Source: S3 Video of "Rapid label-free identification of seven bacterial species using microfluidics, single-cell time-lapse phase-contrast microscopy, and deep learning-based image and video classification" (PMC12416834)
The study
The authors film live bacteria of seven species in the narrow traps of a microfluidic "mother machine" chip and train neural networks to name the species from phase-contrast images alone.

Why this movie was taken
It illustrates the resolution tests, in which images were reduced in size (Lánczos downsampling) to mimic lower-resource imaging. The species is Klebsiella pneumoniae (the paper's strain is ATCC 13883), in Mueller-Hinton medium. All 28 columns show the same single trap at the same time; the number above each is its width in pixels, from 52 (left) to 3 (right). There is no fluorescence: the colours are the Viridis map applied to grey phase-contrast intensity (purple low, yellow high). Traps are about 1.5 µm wide and hold one column of cells; the physical stop appears as a round blob near the top. The dataset was imaged every 2 min; the movie has 35 frames, with no printed clock or scale bar.

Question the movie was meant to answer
What can be seen of the cells in the trap over time, and how does this depend on image resolution?

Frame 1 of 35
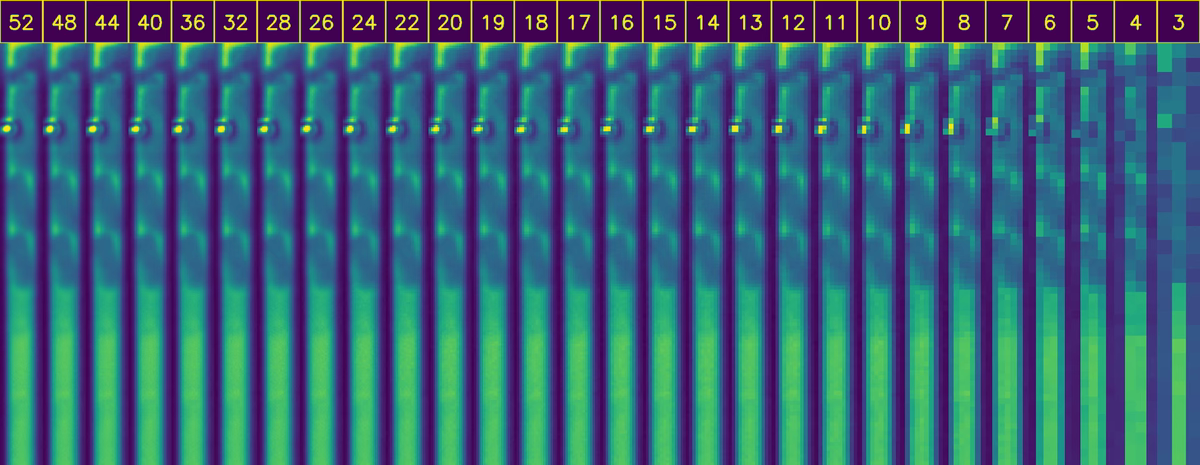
Klebsiella pneumoniae is a non-motile, capsulated rod that elongates by inserting new wall and membrane along its sides, then divides by building a septum at midcell. In a trap about one cell wide, the rods stack end to end. The trap's narrowed inner end holds back the innermost cell while fresh Mueller-Hinton medium feeds the file, so growth can only push the outer cells toward the open end, and the length of the file tracks biomass. Phase contrast darkens the rods because their protein-rich cytoplasm has a higher refractive index than medium; the capsule adds little contrast. The experiment asks how much of this growth, shape and division survives coarse sampling.

Now the file is short. About three rods lie between the narrowed end and the empty, medium-filled remainder of the trap, separated by two bright boundaries at their rounded poles. The innermost is roughly one and a half times as long as the others, so it is probably furthest through its cell cycle. The round blob named as the stop sits on the side wall about halfway along this rod, which continues past it; traps filmed for other species in this study lack such a blob and their cells also end at the narrowing, so the narrowing is the likelier stop. The blob's bright and dark rings could hide a boundary beside it. One still image cannot tell fully parted sisters from late septation, or show growth. The rounded pole shapes blur at coarse sampling, but both boundaries persist as blocks down to 4 pixels; at 3 pixels they are only faint.

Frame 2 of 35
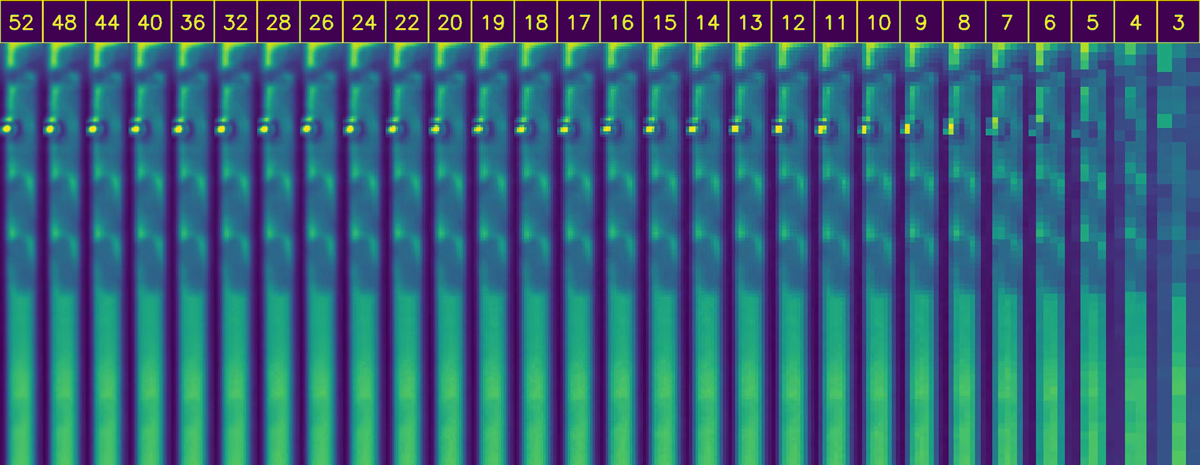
The cells are growing, and the file is lengthening outward from the trap's narrowed inner end. The boundary nearest that end moves slightly, while the next boundary and the outer end of the file move about twice as far. Such graded displacement is what elongation of successive rods would produce, each carrying its outer neighbours along; a file simply sliding would move all boundaries equally. The file gains only about 2% in length, so pole-position error is too large a share of the change to give a doubling time from one interval. The gain of the outermost rod is within that error.

The rods get longer without visibly widening, consistent with insertion of new wall along their sides. No new boundary appears, so the visible count stays at about three and no division is seen. The innermost rod still runs unbroken past the blob on the side wall, with its inner pole hardly moving.

At 3 pixels across, this advance is smaller than one pixel, so growth over one interval is unreadable there.

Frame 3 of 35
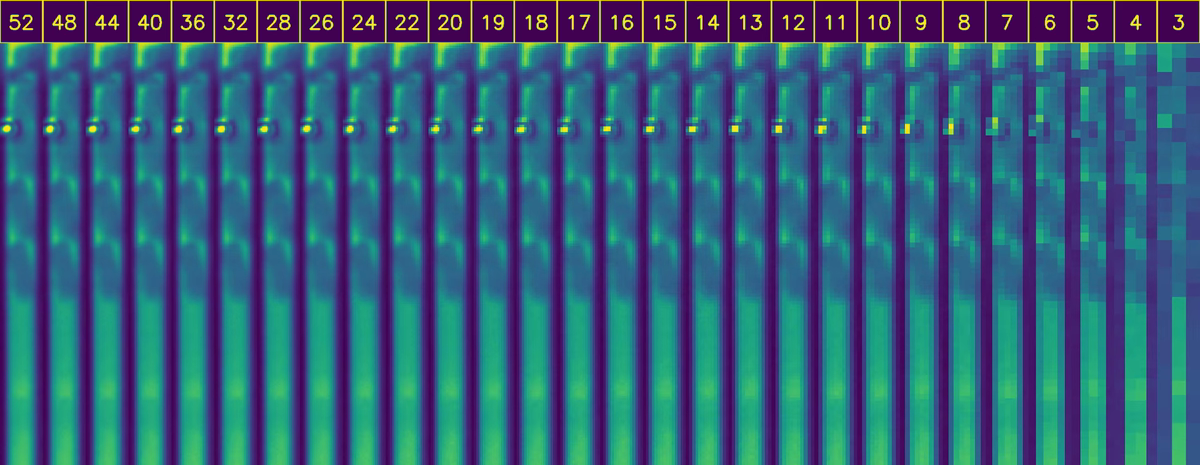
The rods keep elongating, and the file pushes another 3% or so toward the open end. Displacement again grows with distance from the trap's narrowed end: the first boundary moves least, the second further, and the outer end about twice as far as the first. All three rods therefore appear to be gaining length, the innermost and outermost by about 4% and the middle one by about 2%, although pole-position error over one interval covers the differences between them.

Continued growth at the inner end suggests that medium still reaches the innermost cell. Neither boundary deepens clearly, and no constriction can be made out between them, so the cells are still lengthening without a visible division. Early FtsZ-ring assembly could already be under way: in E. coli a persistent ring forms about a quarter of a cell cycle before constriction begins (PMC9426451), and phase contrast would not show it.

The part of the innermost rod lying inward of the blob is essentially unchanged in appearance, so most of its lengthening shows at its outer pole.

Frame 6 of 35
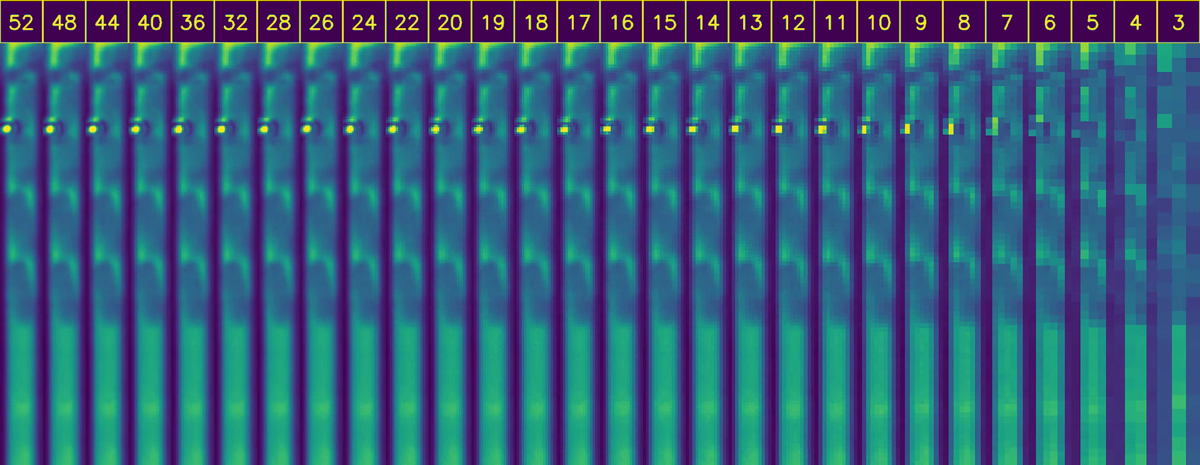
All three rods are elongating. The file, measured from the trap's narrowed end, lengthens by roughly 12% over three intervals, advancing in each one without a pause. If frames are 2 min apart, this gives a doubling time in the mid to upper thirties of minutes. The inner boundary, the second boundary and the outer end move progressively further, and the outer rod clearly gains length, by about 15%.

The innermost rod gains about 13% and the middle rod about 8%, so there is no sign of nutrient limitation deep in the trap. The cells continue to add length rather than width. A bright spot is strengthening on one flank of the innermost rod close to its midlength, beside the blob. This could be an early constriction in the longest cell, although the blob's optical rings overlap the spot and hide the other flank. A faint unevenness also lies near the middle of the outer rod, but no new boundary crosses any rod, so no division is visible.

At 3 pixels, the accumulated biomass gain now shows as a shift of two pixels in the occupied–empty edge. The boundaries remain as faint blocks, too coarsely placed to apportion the growth among rods.

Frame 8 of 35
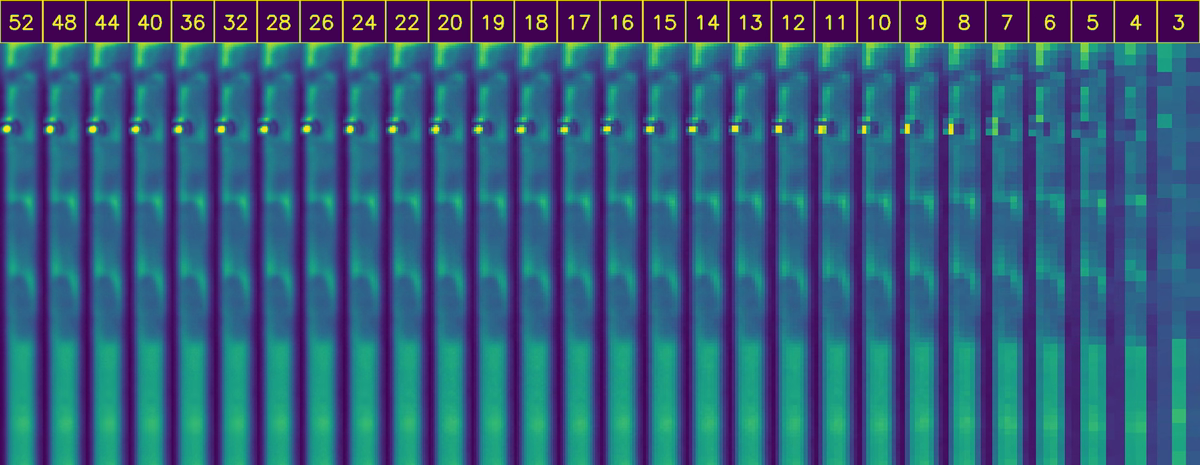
The innermost rod, the longest in the file, appears to be dividing first. A boundary is emerging across it just outward of the blob, clearest on the flank away from the blob and strengthening over both intervals. It lies almost exactly halfway between the trap's narrowed end and the rod's outer pole, and at its midpoint a septum is what this cell would be expected to build. FtsZ is probably guiding that septal synthesis. When it began is uncertain, because the blob's optical rings covered the place, and an older boundary carried out from beside the blob cannot be fully excluded.

The file keeps lengthening, by about 7% over two intervals. If frames are 2 min apart, that fits a doubling time near 40 min. The innermost rod gains about 9%, the middle about 7% and the outer about 4%, differences that pole-position error could explain over so short a time. The unevenness near the middle of the outer rod persists without becoming a pinch.

At 3 pixels, the occupied–empty edge holds for one interval, then jumps one pixel, so coarse sampling turns steady growth into apparent steps.

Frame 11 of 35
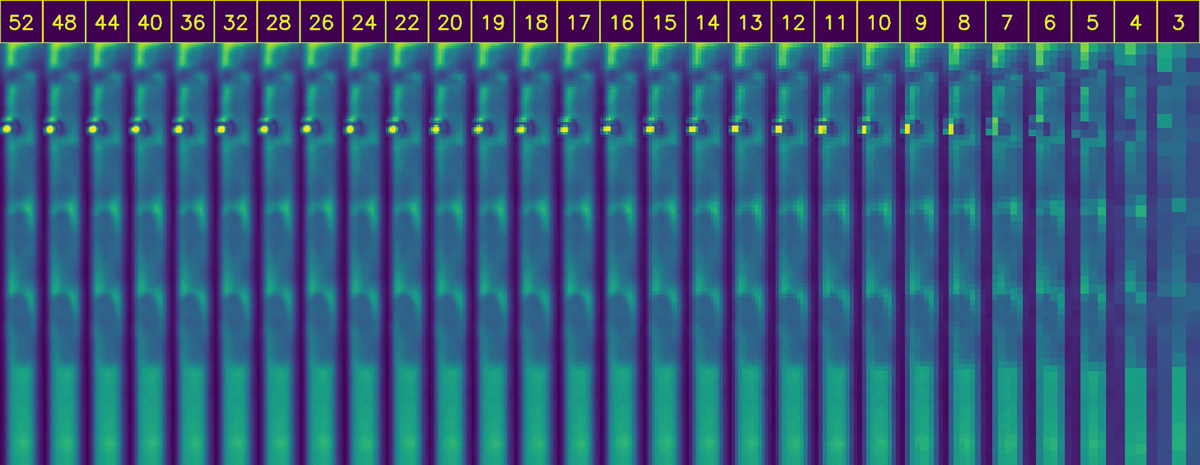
The innermost rod's new midcell boundary now crosses its full width and is nearly as distinct as the older ones, so the cell is completing division into two daughters of similar length. Four cells now lie in the file. The outward daughter has lengthened by about 11% since the boundary became visible, while the daughter against the narrowed end gains only about 4%. Its inner pole is hard to place, so it may be growing slowly or pressing into the narrowing, where extension would not push the file.

The other cells keep elongating, the middle rod by about 14% and the outer rod by about 7%. The whole file gains about 9% over three intervals; if frames are 2 min apart, that is a doubling time in the mid-forties of minutes. That is slightly slower than before, but with the middle rod growing fast it is not evidence of general nutrient stress.

The older boundaries move outward as the cells grow, but no lasting constriction crosses the middle or outer rod. Chromosome replication and septum assembly may be advancing inside, unseen in phase contrast.

At 3 pixels, the occupied–empty edge advances by two pixels, but each cell's gain is smaller than a pixel and cannot be read.

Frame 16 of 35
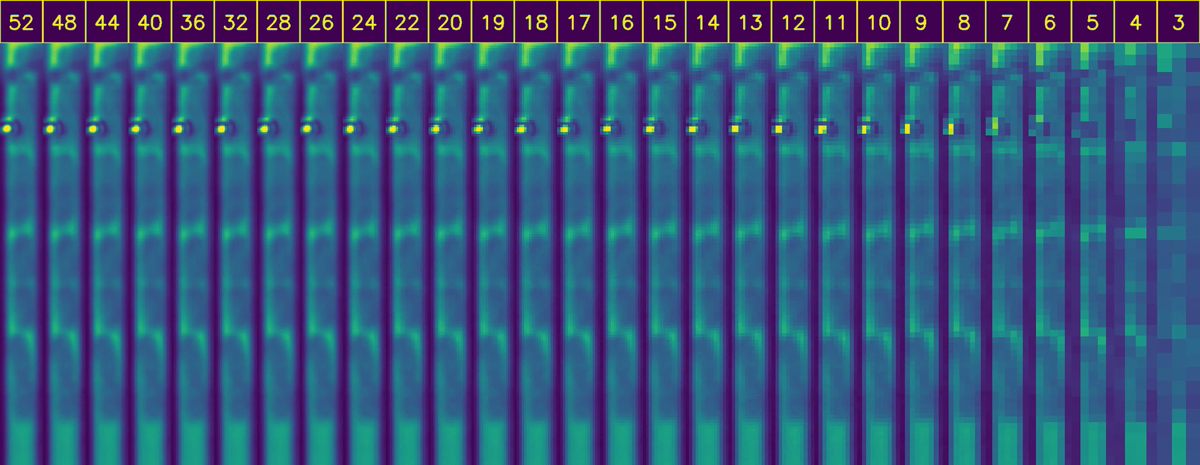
The middle rod appears to be starting to divide. A faint transverse band forms near its midpoint, then persists and strengthens slightly while moving outward with the growing cell. That behaviour fits septal constriction; the outer rod's midcell unevenness has lasted but has hardly strengthened. FtsZ is probably guiding septal wall synthesis in the middle rod, but the band is much weaker than the boundaries between cells, so the daughters have not visibly separated.

The file gains about 20% over five intervals, measured from the trap's narrowed end. At 2 min per frame this implies a doubling time just under 40 min. The middle rod gains nearly a quarter of its length and the outer rod about a fifth.

The innermost rod's two daughters are growing unequally. The outward sister gains about 24%, but the cell against the narrowed end only about 13%, so the boundary between them creeps outward. Slow growth, or extension into the narrowing, could explain this. That boundary is now as distinct as the older ones, with rounded poles forming beside it.

The faint septal band has only about a quarter of the contrast of the established boundaries. It can still be picked out at 4 pixels but is lost at 3, where the stronger boundaries remain as blocks.

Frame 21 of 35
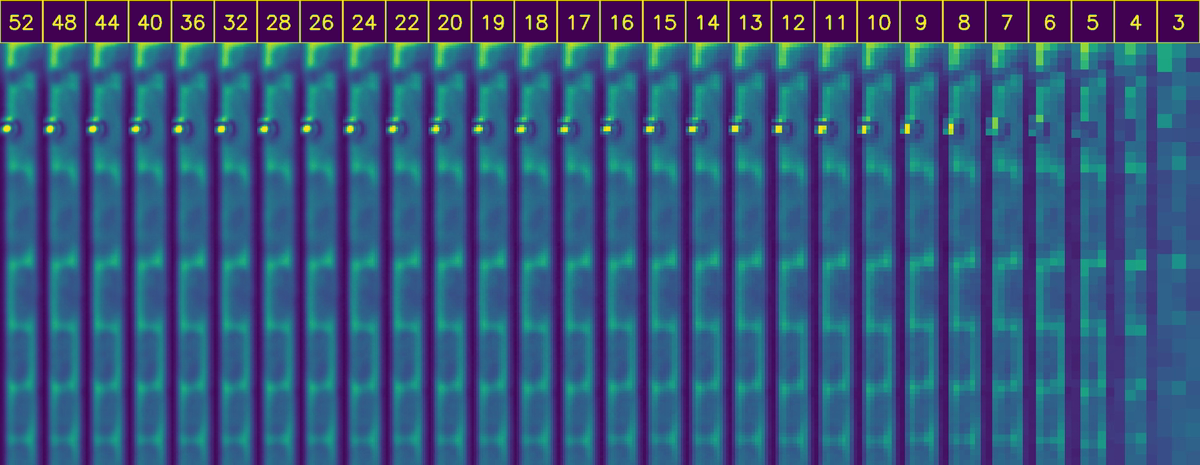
The middle rod is completing its division. Its midcell band strengthens steadily over five intervals (about 10 min if frames are 2 min apart) into a boundary nearly as distinct as the older ones, separating two daughters of almost equal length, each gaining a little over a fifth. The corners beside it become rounded, as expected when septal wall is split and remodelled into new poles. Phase contrast cannot show when the cytoplasms sealed off.

The outer rod follows slightly later: a faint band across its midlength sharpens as it moves outward, so this cell is probably septating too. The innermost rod's outward daughter lengthens by about 17% without a clear constriction.

Its sister against the narrowed end now speeds up. The boundary between them abruptly begins to advance about three times faster than before, and this innermost cell gains about 27%. Its earlier sluggishness may have been real, or its inner pole may have stopped yielding into the narrowing, so that growth now pushes the file.

The outer pole has now left the view, so file length no longer reports total biomass. At 3 pixels the occupied–empty edge is lost too, but most boundaries, including the middle rod's new one, still register as brighter blocks; the outer rod's young septum does not.

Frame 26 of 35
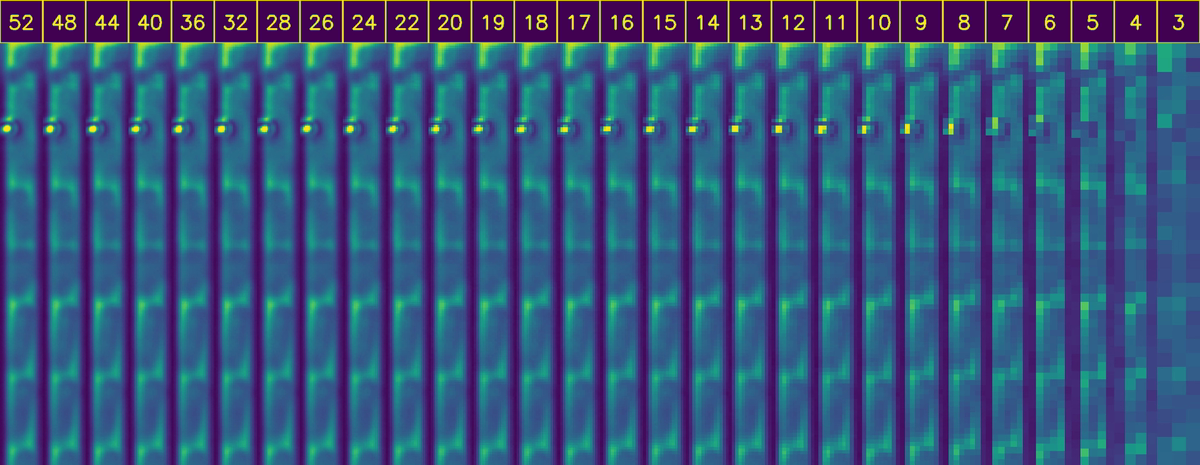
The innermost rod's outward daughter is now starting to divide, in its own second round of septation. A faint band appears midway along it about halfway through this interval, then holds its midcell place and strengthens as the cell moves outward, as the middle rod's septum did. This is probably FtsZ-guided constriction, still too weak to mean separated daughters. The cell lengthens by roughly 22%, a doubling time in the mid-thirties of minutes if frames are 2 min apart, and its sister against the narrowed end gains about as much. The middle rod's daughters gain about 16% each. That difference may be real, but pole position is uncertain.

The two sisters are out of step: the one against the narrowed end, which grew slowly at first, is still shorter and shows no clear band. The boundary between the middle rod's daughters is now as distinct as the older ones, consistent with completed division. The outer cells abruptly look skewed within the trap early on, perhaps because separated cells can tilt independently, although a focus change could contribute.

The outer rod's septum sharpens, then leaves view, so its separation cannot be confirmed. The new septum can still be detected at 4 pixels, but at 3 it is unreadable.

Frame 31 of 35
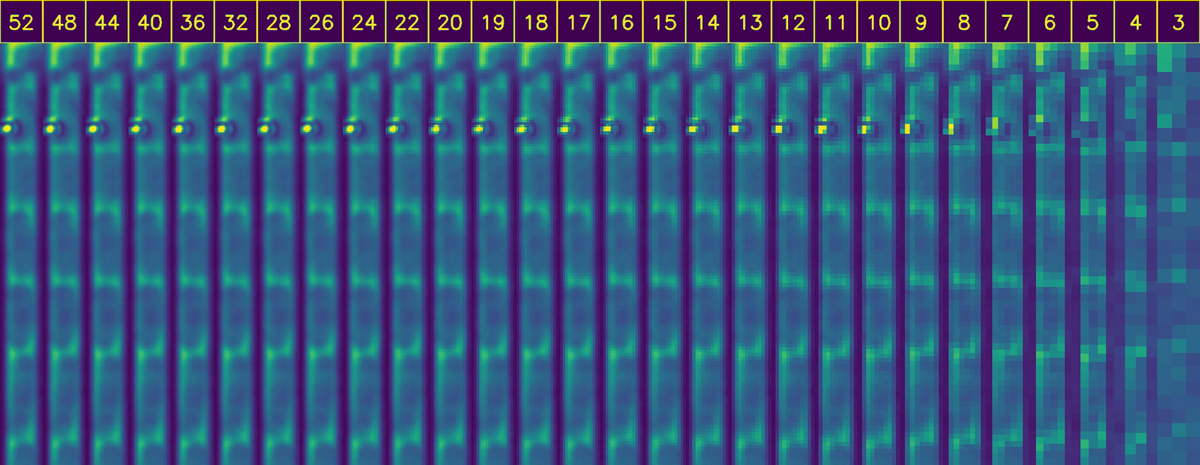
The outward daughter of the original innermost rod is finishing its division. Its midcell septum strengthens over successive intervals until it matches the older boundaries, and it marks off two almost equal daughters, as the middle rod's septum did. The corners beside it are rounding, which fits septal wall being remodelled into new poles, although phase contrast cannot show when the cytoplasms sealed.

Both new daughters gain close to a quarter in length, and the older neighbour still in full view about a fifth. If frames are 2 min apart, that is a doubling time between about 30 and 40 min.

The cell against the trap's narrowed end now divides too. A bright spot appears on its flank just outward of the blob early in the interval, spreads into a full-width band over the next few frames and strengthens to match the older boundaries. It lies close to halfway along the cell, as a midcell septum would. It comes about 8 min after the sister's septum, but at a similar cell length. The hooked boundary outward of it also levels out.

The outward sister's septum now survives sampling down to 3 pixels, where the boundaries in view still show as blocks, although the rounding of the poles is lost.

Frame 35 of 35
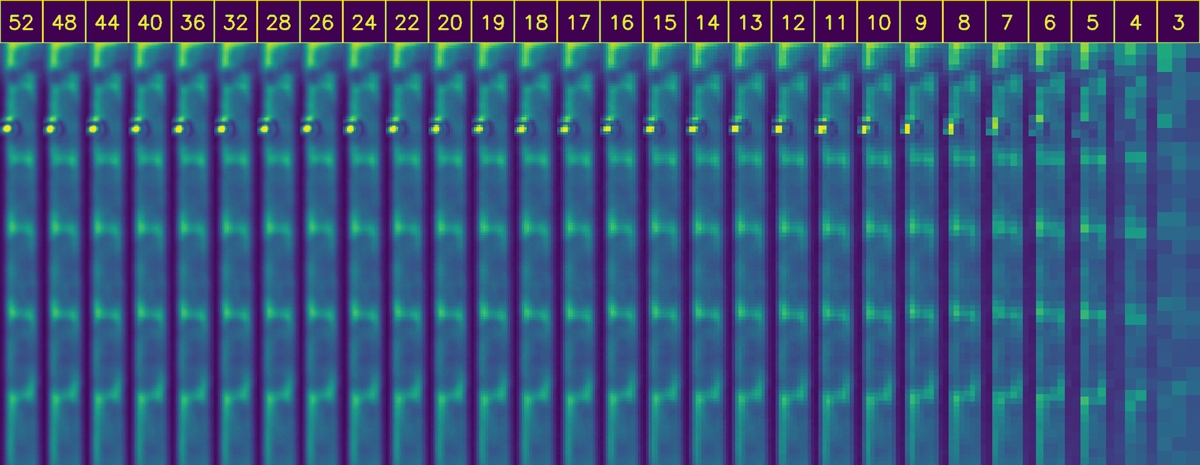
The file now holds a new generation of separate, growing cells. The septum that split the outward sister is as distinct as the older boundaries, with rounded poles on either side, and its daughters lengthen by roughly 17% and 15% over four intervals. If frames are 2 min apart, that is a doubling time of 35-40 min.

The newest boundary, nearest the trap's narrowed end, persists, strengthens and moves outward, so the innermost cell has divided there. Both of its daughters gain about 17%, though the inner pole of the innermost is hard to place. Each boundary advances at a speed nearly proportional to its distance from the narrowed end, about 3.6% of that distance per frame. That is what uniform elongation of all the cells against a fixed inner end would give, so there is no sign of nutrient limitation, and the blob on the side wall, already well behind the newest boundary, neither anchors the file nor stops division beside it.

No new septum is clear, as expected for recently born cells. At 4-5 pixels the boundaries survive as clear blocks; at 3 the four visible here still register as fainter blocks, enough for a rough count but not for pole shape.

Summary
*Klebsiella pneumoniae* grows here as a single file of rods. Each rod elongates without visible widening, and the trap's narrowed inner end makes growth push outer cells toward the open end. The round blob named as the stop is a fixed body on the side wall that the innermost rod lies beside; traps filmed for other species in this study lack it. Times assume 2 min per frame.

At 0 min about three rods filled the inner trap. The longest, innermost rod divided first: a midcell boundary emerged beside the blob at about 12-14 min (frames 7-8) and was distinct by 20 min (frame 11). The middle rod's septum appeared at about 26 min and was distinct by 40 min (frame 21). The outer rod septated slightly later but left view before separation could be confirmed. The innermost rod's outward daughter began septating at about 46 min and its sister against the narrowed end at about 54 min; both septa were distinct by 60 min (frame 31), and their daughters kept growing to 68 min (frame 35).

Individual cells mostly doubled in about 35-40 min. FtsZ-guided septal synthesis and remodelling of the septum into poles are known mechanisms, not seen directly. Growth showed no lasting sign of nutrient limitation.

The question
Partly answered. At full width the movie shows elongation, several midcell divisions (frames 7-11, 14-21, 24-31) and growing daughters (35). Resolution limits these differently. Pole shape blurs with coarse sampling, but established boundaries keep most of their contrast as blocks down to 4 pixels. Young septa are weak at every width (about a quarter of that contrast in frame 16), yet persist to about 4 pixels and are lost at 3 (frames 16 and 26). At 3 pixels, growth is read most directly from the occupied–empty edge while it is in view (through frame 18), in one-pixel steps; most established boundaries still register as fainter blocks, so cells can be roughly counted, but new septa are dropped. One trap and one species cannot show what a classifier needs, and visual legibility is not classification accuracy.

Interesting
1. Division may be linked to cell length. Four cells began visible septation over some 26 min (frames 14-27), yet at lengths within about 10% of their mean. The sister against the narrowed end started about 8 min after the outward one, at about the same length. This could reflect size-linked division, such as an adder. Confidence is low: four cells, uncertain poles. Test: track birth length, added length and division length over many generations.

2. Visible septation takes roughly 8-14 min, perhaps a quarter to a third of the doubling time. In *E. coli*, the midcell phase signal rises at about the onset of constriction, while a persistent Z ring forms about a quarter of a cycle earlier (PMC9426451). Confidence is moderate for the duration of visible septation, low for true constriction. Test: image an FtsZ fusion and fluorescent D-amino acids, with a membrane dye to time closure.

3. Two sisters of nearly equal birth length diverged. Over frames 8-16 the one against the narrowed end gained about a fifth, its outward sister well over a third; the first then abruptly matched the usual pace. Either contact with the end slowed it, or its inner pole first extended into the narrowing unseen. Confidence is moderate for the unequal outward push, low for its cause. Test: use membrane and nucleoid labels in traps with different end gaps, comparing innermost cells with their sisters.

